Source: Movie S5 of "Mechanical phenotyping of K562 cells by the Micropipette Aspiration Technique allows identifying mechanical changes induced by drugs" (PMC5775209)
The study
The authors hold single suspended cells of the human erythroleukemic line K562 at the mouth of a glass micropipette, apply a sudden constant suction, and follow the part of the cell drawn into the pipette (the protrusion) over time. They compare untreated cells with cells incubated for different times in OTC, a veterinary antibiotic formulation of oxytetracycline (4 µM).

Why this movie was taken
It is an example of a single cell incubated with OTC for 48 h, then subjected to a negative pressure jump of 30 Pa. It is a single panel, in differential interference contrast (DIC) on an inverted microscope (20x or 40x objective); there is no fluorescent marker, and bright and dark shading is optical relief. The micropipette comes in from the right, with the cell at its tip. Frames are 1 s apart (36 frames); no clock or scale bar is printed. Pipette inner diameters in the study were about 5–10 µm. The moment of the pressure jump is not marked in the frames.

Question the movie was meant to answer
How do the protrusion and the rest of the cell behave over time under constant suction?

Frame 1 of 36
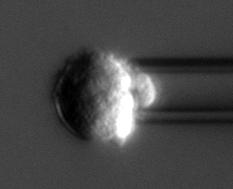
A K562 cell, a leukemic precursor that grows in suspension, is held at the pipette mouth, where its surface seals the opening. Such a cell keeps itself round through its cortex, a thin actin-myosin network tethered to the plasma membrane that contracts against the pressure of the cytoplasm. Spare membrane is stored in folds and microvilli, and the large nucleus is generally stiffer than the cytoplasm around it. Suction tests how these parts share a load: the first rapid bulge mostly reports elastic resistance of the cortex, while slower creep reports viscous flow of the cytoplasm and rearrangement of actin crosslinks and motors. A later retraction under constant suction would suggest active cortical contraction. The question here is how 48 h in OTC affects that response; one movie without its control cannot settle it.

At this moment the cell has already been drawn a little way in, as a short, rounded cap about one pipette radius long. The cap could reflect the holding suction or the start of the 30 Pa jump. The body outside remains nearly spherical, roughly two and a half times as wide as the pipette bore, so its cortex still holds its shape. Its granular texture probably comes from organelles and surface folds; the nucleus cannot be distinguished.

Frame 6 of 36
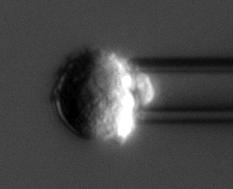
The cell holds its protrusion for about three seconds and then starts to pull it back. The cap keeps its rounded front about one pipette radius inside the mouth until roughly frame 4; after that its tip moves steadily toward the body, at about 0.1 µm/s if the bore is 5–10 µm, and by the end the cap is roughly a tenth shorter. The loss is small, but it exceeds the frame-to-frame variation and appears across the whole front, so the retraction is real.

A short cap can hold still when its curved, tense cortex produces an inward pressure that offsets the pipette's pull; a cell whose cortex had yielded would be expected to keep flowing in. The authors' legend places the retraction after the 30 Pa jump. If so, the elastic entry is already over, and the actin-myosin network has gone from holding the load to probably contracting against it. The body stays round, with slight shifts in its granular texture that probably reflect small surface or organelle movements.

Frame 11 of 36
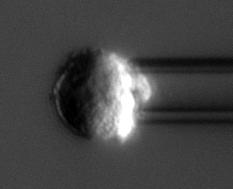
The cell keeps pulling its protrusion back toward the body at a nearly constant speed. Over these five seconds the cap loses roughly a sixth of its length and becomes slightly narrower, and the edge along one pipette wall retreats about twice as far as the edge along the other. With a bore of 5–10 µm the tip moves at about 0.06–0.13 µm/s. At this pace a cap a few micrometres long would take roughly half a minute or more to withdraw, somewhat faster than the 1–2 min that blebs in other cells take to retract as a new cortex contracts under their membrane (PMC4632591).

A passive viscoelastic cell under steady suction would creep inward or stop, so if the 30 Pa is being held, the cortex is probably doing work: myosin contracts the actin network and pushes cytoplasm back out. A drop in effective suction, for example through a leak at the mouth, could also let a stretched cap recoil, and the movie cannot exclude this. The body stays round and in place; the returned volume is too small to swell it visibly.

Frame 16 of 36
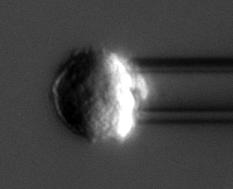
The cell keeps pulling its protrusion back, and the rest of the body now begins to respond. The cap loses roughly another fifth of its length at about the same 0.1 µm/s. This steady pace suits ongoing actomyosin contraction, though slow viscous recoil after a loss of suction would look similar.

The far pole, opposite the pipette, already has a slightly kinked contour and now moves outward by a few tenths of a micrometre at most, while the flanks look rough, with small points. Paler granular cytoplasm also starts to show in the middle of the body, where the shading was darker. Contraction could link these changes: it raises internal pressure, and a softer patch of cortex at the far pole gives way. Cytoplasm returning from a cap that recoils passively could also push the far pole out, so this does not separate the two causes. The pipette walls stay equally sharp, which argues against a focus shift, but slight rotation of the cell could also alter its outline and shading.

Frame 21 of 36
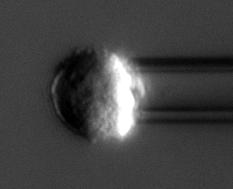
The cell draws its protrusion back without slowing, while its far side starts to yield in a new place. The cap loses roughly a third of its remaining length, at about 0.1–0.15 µm/s, and flattens into a shallow crescent that persists mainly along one pipette wall. A flatter cap of the same cortical tension would resist suction less, so continued shortening at a steady 30 Pa implies that tension in the cap or pressure inside the cell is still rising, probably through myosin contraction. A gradual loss of effective suction remains the alternative.

At the far pole the kinked contour smooths into an arc and edges slightly outward. In the last one or two seconds the shoulder beside the pole, on the side where the crescent persists, also begins to swell. Cytoplasm pushed from the cap could be filling softer cortex there, like the start of a broad bleb, but DIC cannot show whether membrane has detached. Granular cytoplasm keeps spreading through the middle, and the small points on the flank persist.

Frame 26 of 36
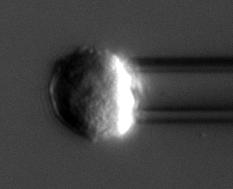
The cell now bulges at the shoulder beside its far pole while it finishes withdrawing the protrusion more slowly. A distinct dark knuckle stands out on the shoulder about a second into the interval and broadens until that part of the surface has moved out by roughly 0.5–1 µm, clearly more than the far pole itself. It lies on the side where the cap's crescent persists. This growth over seconds in one sector suits a broad bleb or a patch of weak cortex yielding to internal pressure, and the bulge is large enough to take in much of the cytoplasm expelled from the cap. Slight rolling of the cell could bring a bump into profile and look similar.

The cap gives up about another third of what remained, at roughly 0.1 µm/s or less, and its edge becomes faint. The cell's edge beside the mouth stays nearly in place, so the body lengthens rather than sliding off the pipette. Granular cytoplasm, which has been spreading gradually, now reaches well toward the far pole; organelles may be redistributing, or the cell may be turning or changing height slightly. Active contraction remains likely, but falling suction is not excluded.

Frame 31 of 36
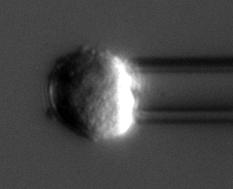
The cell has nearly finished withdrawing its protrusion, and a second swelling appears on its far side. Only a shallow, faint-edged remnant stays in the mouth; it still shortens a little for the first two or three seconds and then barely moves. The broad shoulder bulge grows for about two more seconds and then stops, so cap withdrawal and this bulge end at nearly the same time, as expected if one feeds the other.

About three seconds into the interval, just as the bulge stops, the outline on the other side of the far pole thickens into a small dark knob that becomes clearer by the end. It could be a bleb, where pressurised cytoplasm lifts membrane from a locally weak cortex; that would fit contraction raising internal pressure. A particle sticking to the surface or coming into focus would look similar, and the pipette walls have softened slightly, which suggests a small focus shift. Persistence and growth from the same spot would favour a bleb.

The granular texture spreads a little further across the middle and then stays. The cell shows no renewed inward creep, leaving active contraction likely but lost suction still possible.

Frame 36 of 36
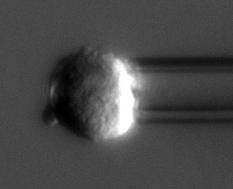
The cell has stopped withdrawing its protrusion and is now probably blebbing at its far side. The shallow remnant in the mouth holds its position, while the knob beside the far pole stays attached at the same spot and keeps growing. It swells fastest until about two seconds into the interval and then slows, reaching about 0.4 of the bore, or 2–4 µm, with a widening base. Its relief runs in the same direction as the cell's, as expected for cytoplasm denser than the medium. The earlier shoulder bulge on the other side of the pole holds or subsides very slightly. Attachment, growth and slowing favour a bleb over a drifting particle, and the authors' legend also reports blebs on the external part of the cell at the end.

In other cells, blebs form where the membrane detaches from the cortex or the cortex ruptures, and expand under internal pressure (PMC3989058), typically for 10–30 s before a new cortex forms inside (PMC4632591). Here that implies raised internal pressure or a local weak point, which supports active contraction without excluding lost suction. Over the movie, this OTC-treated cell expelled most of its protrusion instead of creeping inward; whether OTC caused that needs matched controls.

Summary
A suspended K562 cell resists suction with its actin-myosin cortex, which carries tension around a viscous cytoplasm. Passive stretch and creep would carry the protrusion inward; cortical contraction can push it back. Here the protrusion starts (0 s) as a rounded cap about one pipette radius long and holds for about 3 s. The cell then withdraws it at a nearly constant 0.1 µm/s or so (0.07–0.15 µm/s for a 5–10 µm bore): it is a thin crescent by 20 s and a faint remnant by about 26 s, after which withdrawal nearly stops. The rest of the cell also changes. Granular cytoplasm spreads gradually across the middle from about 10 s to 29 s, and the far pole edges outward from about 12 s. From about 19 s to 27 s the shoulder beside the far pole swells into a broad bulge. From about 28 s a knob, probably a bleb, grows on the other side of the pole, slowing after about 32 s. Actomyosin contraction raising internal pressure would link these events, but no marker shows myosin or actin.

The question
The movie answers this partly. It shows the behaviour clearly: the protrusion does not creep inward but holds briefly, then retracts almost completely (frames 1, 11, 21 and 26), while the body stays at the mouth, lengthens slightly away from the pipette, bulges at one far shoulder (frames 22–28) and probably blebs on the other side of the far pole (frames 29–36). That is unlike a passive viscoelastic cell under steady suction. In the study's Movie S1, an untreated cell under the same 30 Pa jump does the opposite: its protrusion advances quickly and then creeps inward by about 0.6 of a bore in 35 s, without retracting. The authors' legend for cells exposed for 16 h says blebbistatin, which inhibits myosin II, turned their oscillations into continuous growth, which makes myosin contraction plausible here too. The cause is still uncertain: the pressure jump is unmarked, no rapid entry is visible, and falling suction could also let the cap recoil. One treated and one untreated cell cannot establish an OTC effect.

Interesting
1. The far side yields twice in sequence: a broad shoulder bulge grows during late withdrawal and stops as withdrawal ends, then a small knob starts on the other side of the pole. Pressure may be released first through a soft patch of cortex, then through a local detachment. Fairly sure of the order, moderately sure the knob is a bleb, less sure for the broad bulge, since rolling could mimic it. Image membrane and actin markers, with and without blebbistatin.

2. The cap withdraws unevenly: its edge along one pipette wall retreats first, leaving a crescent near the other (frames 11 and 21). Contraction or adhesion to glass may differ around the cap. Fairly sure of the asymmetry, unsure of its cause; a leak along the freed side is possible. Image labelled myosin, coat the glass against adhesion, and track beads in the pipette to detect leakage.

3. Granular texture spreads across the body while a pointed tip on the flank near the mouth rounds off (frames 16–30). Cytoplasm may be flowing toward the far pole while surface folds unfold. Low confidence, since rolling or a small focus shift would look similar. Track labelled nucleus, organelles and membrane in three dimensions.

